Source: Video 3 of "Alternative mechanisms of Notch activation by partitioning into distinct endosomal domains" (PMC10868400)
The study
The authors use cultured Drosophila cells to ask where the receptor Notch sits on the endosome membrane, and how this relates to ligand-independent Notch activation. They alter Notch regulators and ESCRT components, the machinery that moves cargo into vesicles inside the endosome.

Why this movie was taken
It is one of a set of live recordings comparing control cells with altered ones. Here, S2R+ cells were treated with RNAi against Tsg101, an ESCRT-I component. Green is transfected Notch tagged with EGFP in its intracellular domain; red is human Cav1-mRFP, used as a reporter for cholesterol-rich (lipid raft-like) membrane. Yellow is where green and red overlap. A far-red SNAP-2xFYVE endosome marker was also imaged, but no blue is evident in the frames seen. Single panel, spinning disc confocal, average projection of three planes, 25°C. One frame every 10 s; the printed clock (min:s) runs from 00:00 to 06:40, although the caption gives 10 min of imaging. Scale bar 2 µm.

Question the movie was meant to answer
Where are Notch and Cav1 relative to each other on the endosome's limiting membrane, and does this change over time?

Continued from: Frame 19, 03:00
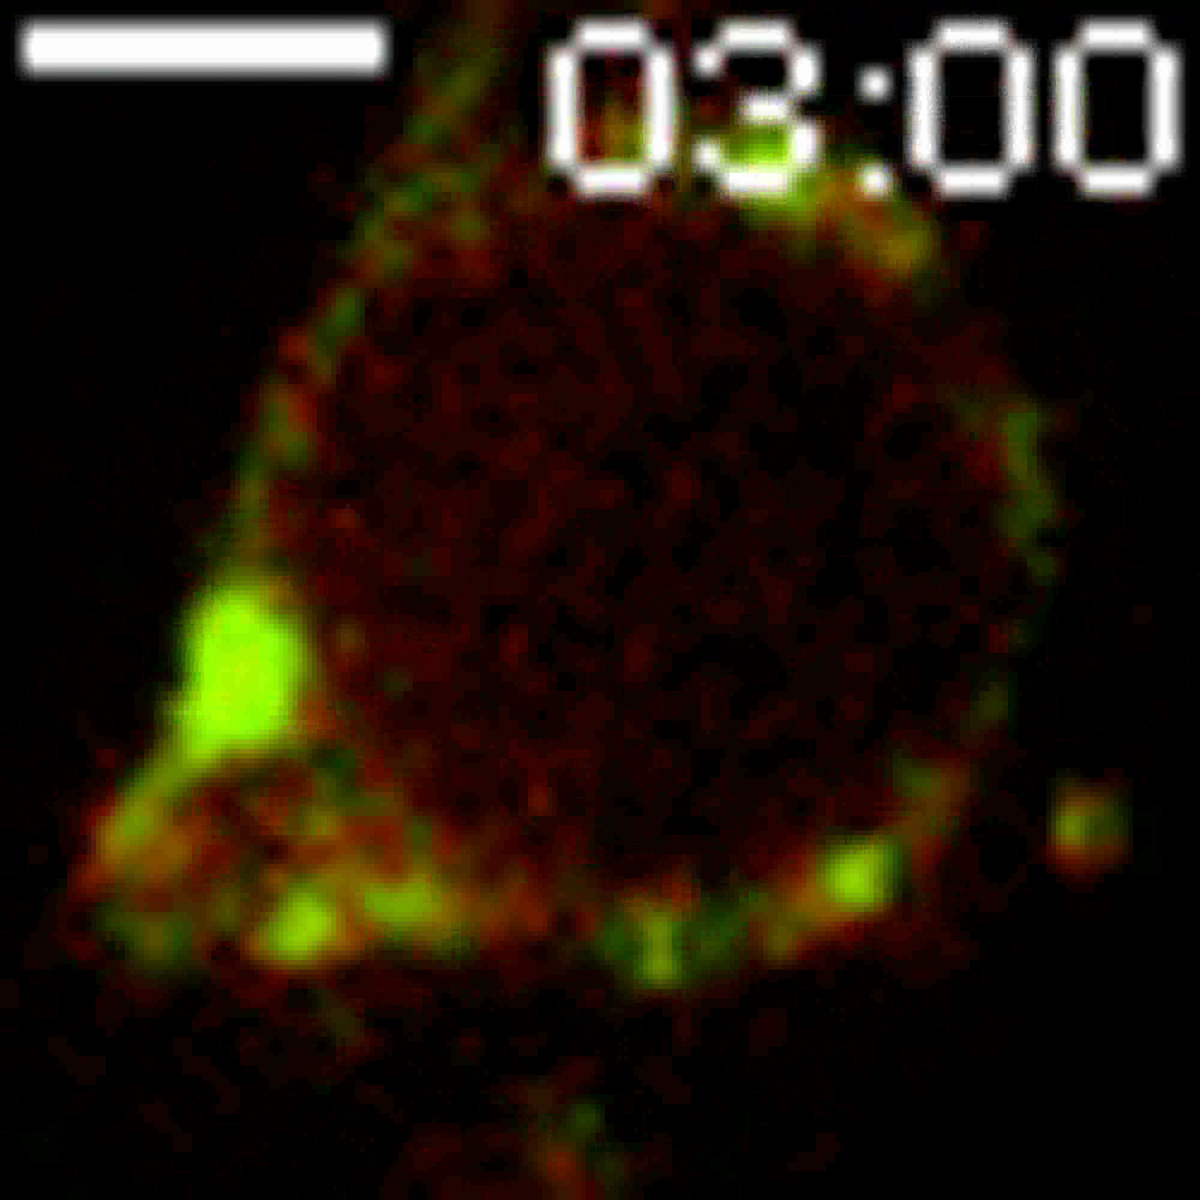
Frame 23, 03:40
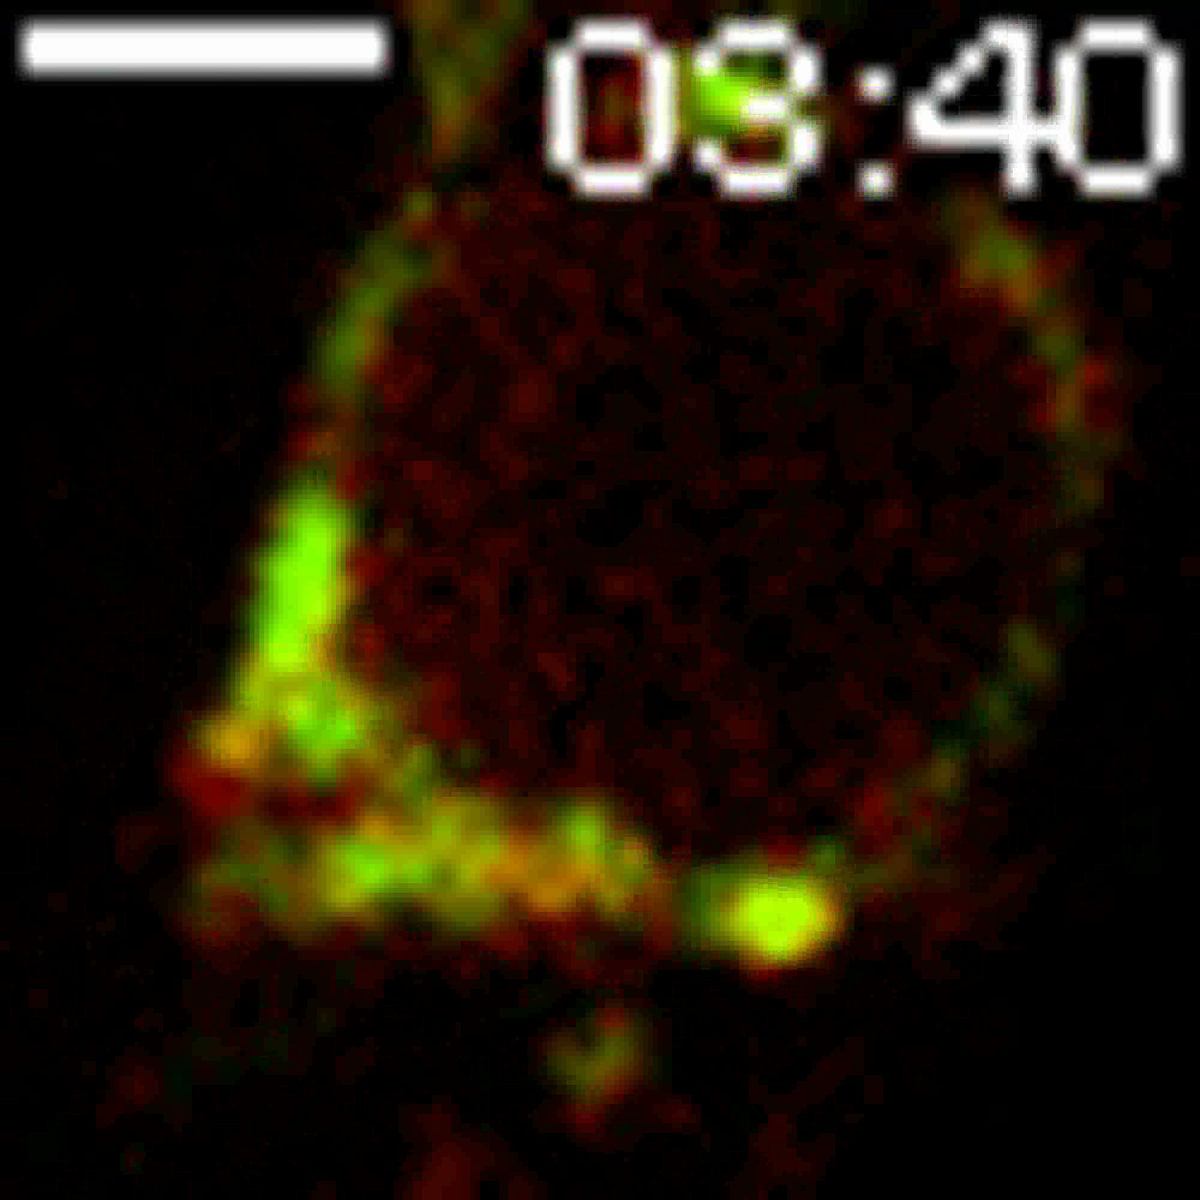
The endosome keeps two kinds of Notch concentration side by side: a persistent Notch-weighted domain, and mixed Notch/Cav1 membrane that reorganises every 10–20 s. The Notch-weighted body dims at 03:10 while the mixed cluster next to it brightens, but it is intense again by 03:20. Such a fast reversal suits movement through focus better than Notch transfer between them. The body then lengthens and narrows along the rim, and at 03:30 it joins a mixed limb on the endosome side. It is therefore either a domain of the limiting membrane or a compartment flattened against it; its continuity with that limb weakens my earlier preference for a docked compartment. By 03:40 mixed membrane spreads along the adjoining rim, with Cav1-rich material at the outer corner.

On the far rim, a compact mixed focus appears at 03:20 near where the Notch-weighted spot had been and persists, most Cav1-rich at 03:30. Overlap is thus recurrent but never complete, and I see no Notch moving inward.

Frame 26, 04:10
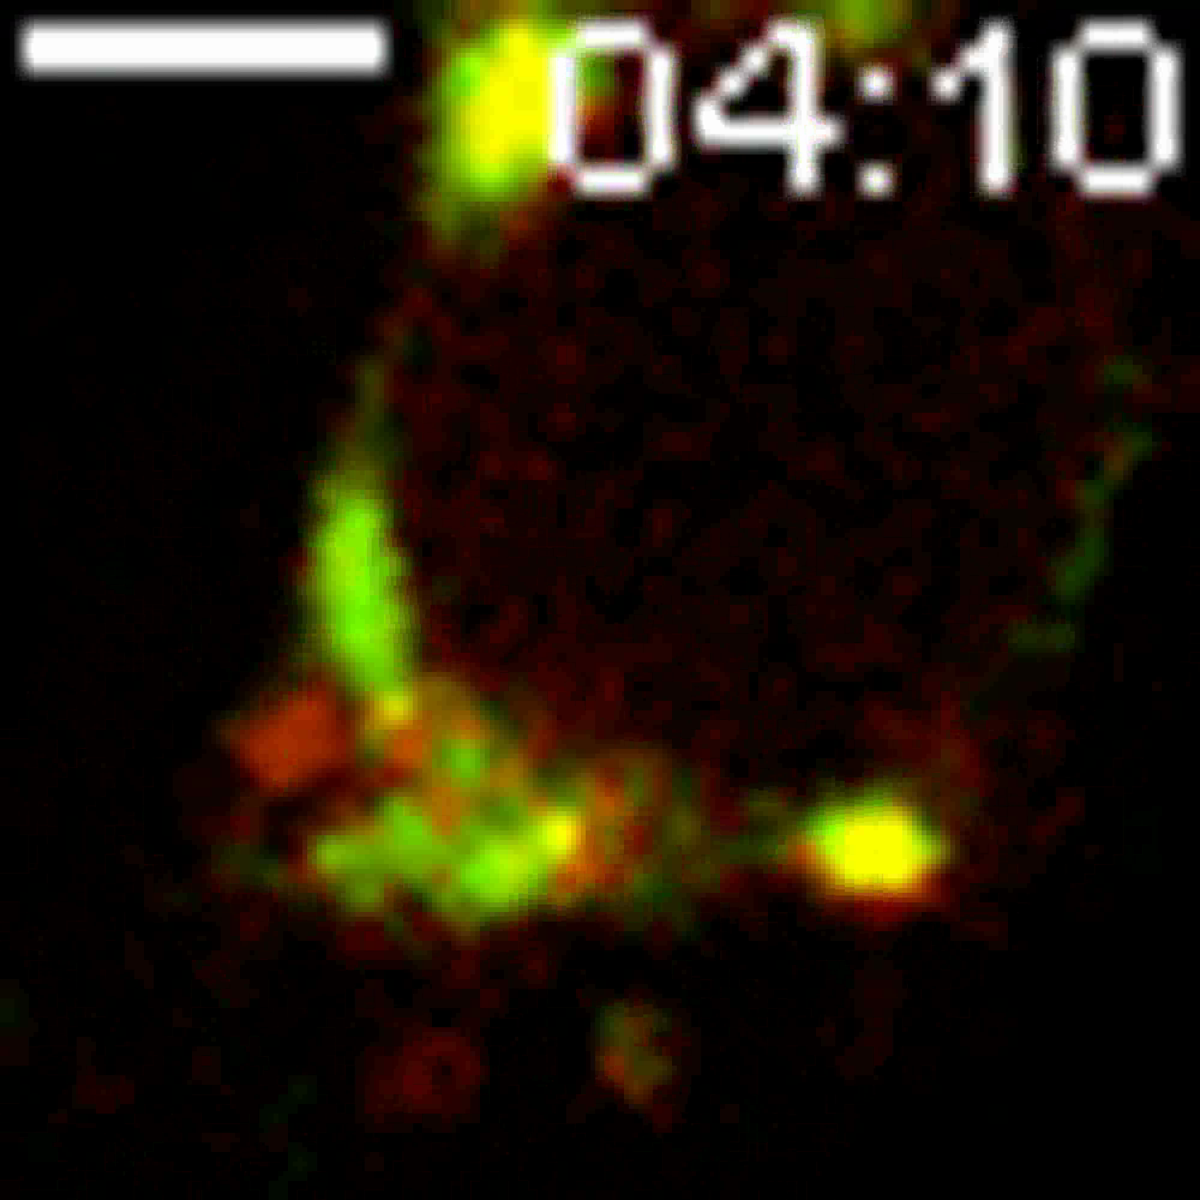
The endosome now carries several Notch domains of different composition and stability, and a large mixed one appears abruptly. Between 04:00 and 04:10 an intense Notch/Cav1 cluster appears on the rim beyond the Notch-weighted body, just as the mixed strand linking them, strongest at 03:50–04:00, thins. The strand may have condensed into it, but its size and suddenness fit an arriving compartment or movement into focus at least as well.

The Notch-weighted body persists throughout, and the compact mixed focus, now seen for about 50 s, slides along the rim away from the mixed cluster, partly because the whole endosome shifts. It gains Cav1 relative to Notch from 03:50, so a lasting domain need not keep a fixed composition.

At the corner, Cav1 gathers into a distinct Notch-poor body, while the mixed band becomes a mosaic of Notch-weighted and Cav1-rich patches. That suits local unmixing, or crowded small vesicles. Elsewhere the rim keeps thin, Notch-weighted stretches, with no visible sorting inward.

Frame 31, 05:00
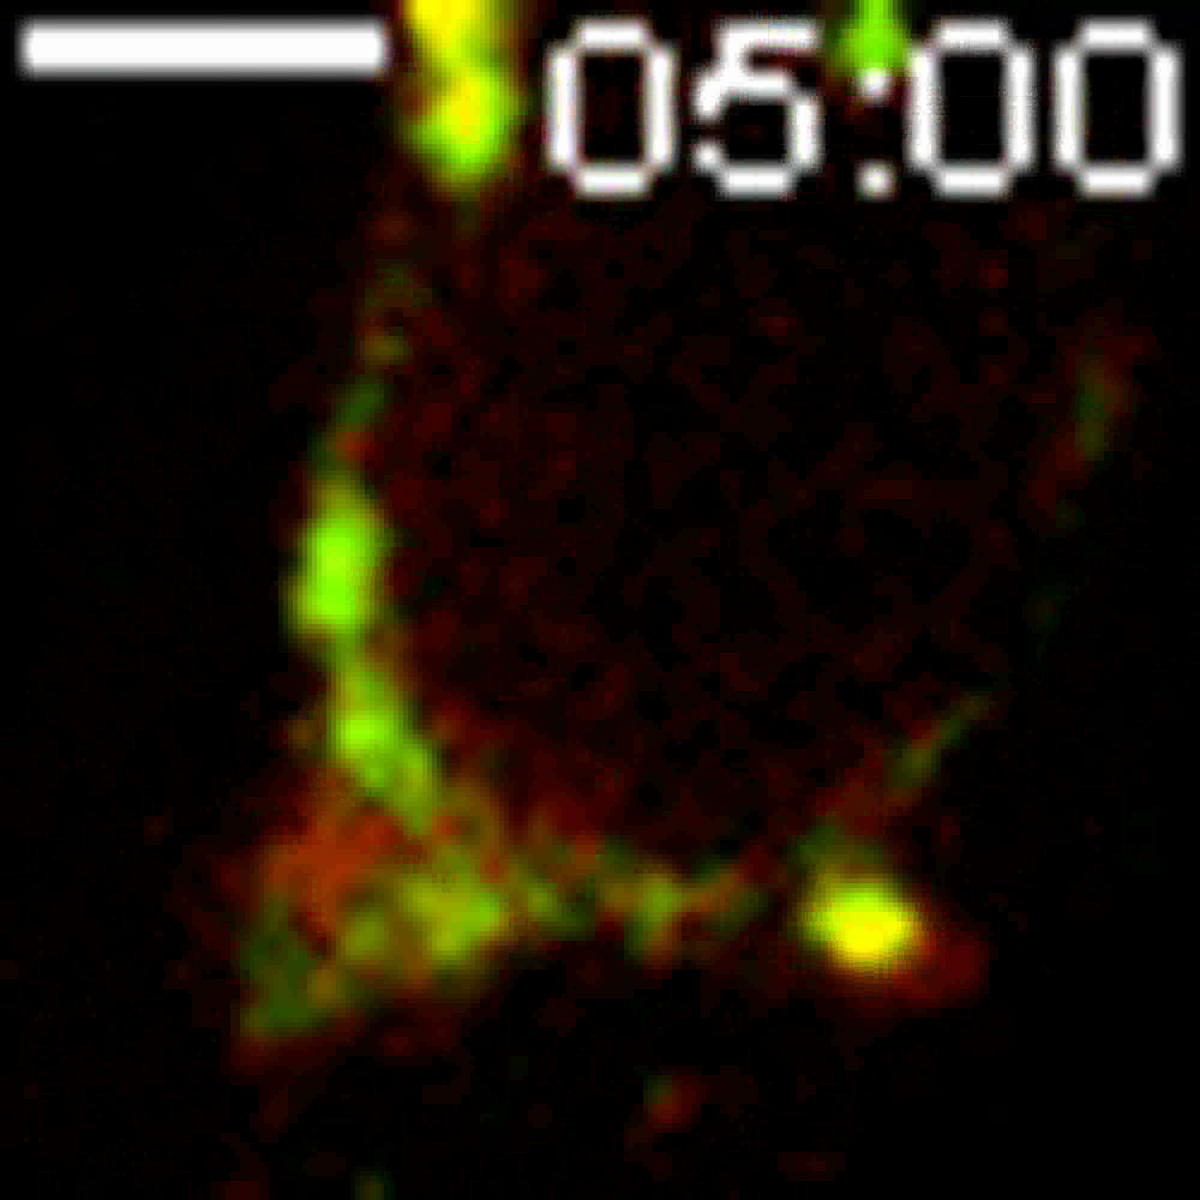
The Notch-weighted body now behaves more like part of the limiting membrane than a separate compartment. It resolves into two beads along the rim by 04:30, looks like one continuous wedge running into the corner at 04:50, and is beaded again at 05:00. A fluid domain that splits and rejoins would do this, though blur could join two close beads.

At the corner, the mosaic of Notch and Cav1 gathers into an intense mixed cluster by 04:40, then loosens into a dimmer band. By 05:00 Cav1-rich material fills the angle between this band and the Notch strand, so segregation recurs after mixing.

The compact mixed focus, now about 100 s old, ends up slightly outside the line of the rim with Cav1 beside it, which makes a docked vesicle more plausible. The cluster that appeared at 04:10 shifts at the field's edge between frames, favouring movement over condensation from the strand. I see no Notch sorted inward.

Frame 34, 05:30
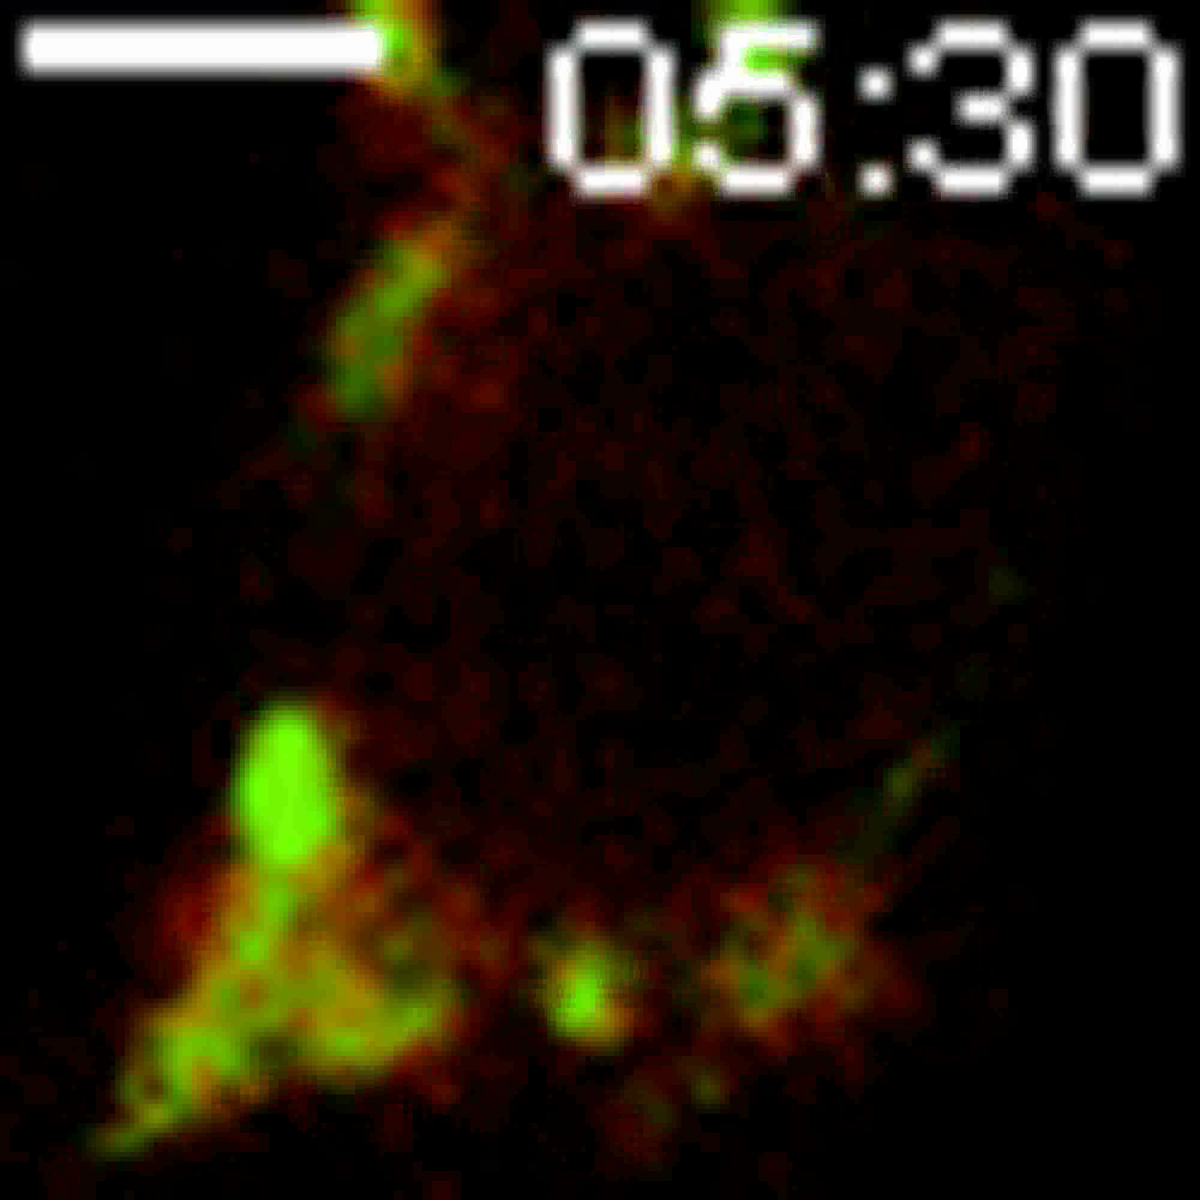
The Notch-weighted domain on this endosome draws together while the long-lived mixed focus fades, but the endosome is also moving, so not all of this is rearrangement within the membrane. The two Notch beads become a single dimmer strand by 05:10, brighten at 05:20, and form a compact, intense oval by 05:30, still linked by a Notch strand to the corner. Rounding up under line tension would explain this, though a change of focus could add to the brightening.

The compact mixed focus loses its peak by 05:10, partly brightens at 05:20 and is a broad, grainy Notch/Cav1 patch by 05:30. Both proteins fall together while the endosome slides back by about 0.8 µm between 04:50 and 05:30, and at 05:10 the brightest Notch membrane dims elsewhere too. Movement through focus is therefore the likeliest cause, although a loosening domain or a docked vesicle fusing and spreading its cargo would look similar. Between it and the corner, a mixed spot seen from 05:10 becomes Notch-weighted; Cav1 persists nearby, so bleaching alone is unlikely.

The mixed corner membrane stretches into a pointed tail by 05:30, consistent with pulling by a tether or motors. Notch-bearing membrane also reappears higher on the same rim, with no visible inward sorting.

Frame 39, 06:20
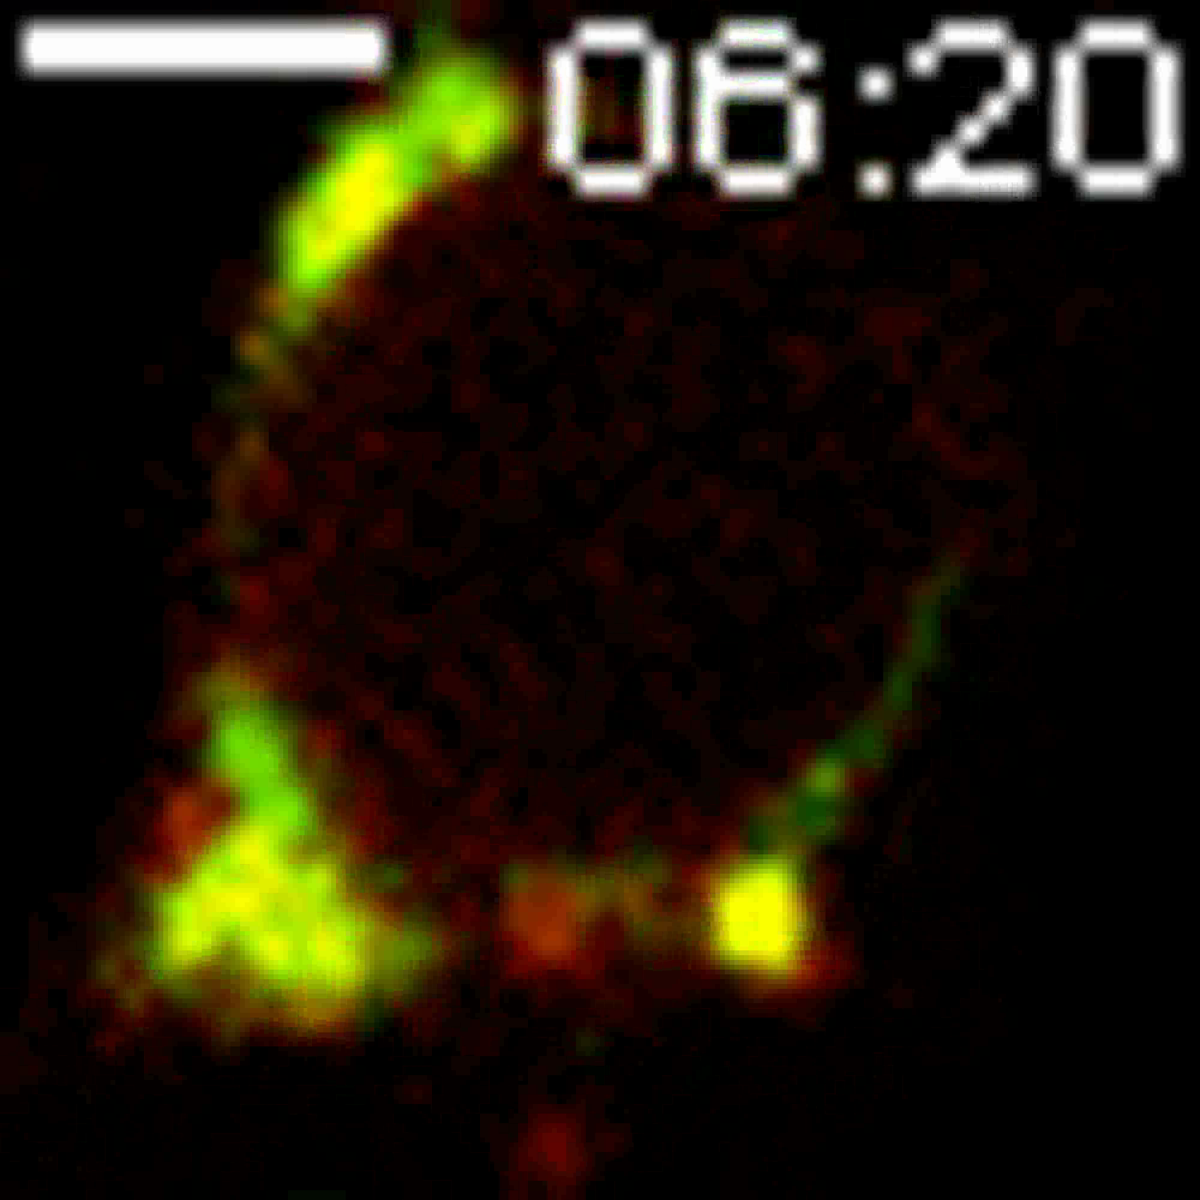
The endosome keeps its compact Notch/Cav1 focus, which flickers in brightness without dispersing. It is intense at 05:40, weak at 05:50 and compact again from 06:00; such quick recovery of both proteins favours movement through focus over fusion and spreading of cargo.

From this focus a thin Notch strand with little Cav1 becomes clearer along the rim by 06:20. Between the focus and the corner, membrane that was Notch-weighted becomes Cav1-rich and Notch-poor by 06:10, with a separate Cav1-rich body outside. Each protein therefore still occupies some membrane largely without the other.

At the corner, the pointed tail shortens and mixed membrane gathers into an intense cluster, as if tension on the tether had relaxed. The Notch oval loosens into a strand running into it, so its rounding was temporary. Higher on the rim, a mixed domain comes and goes, then lies as a curved cap at 06:20, probably by sliding or endosome movement. Notch remains on the limiting membrane, with no visible inward sorting.

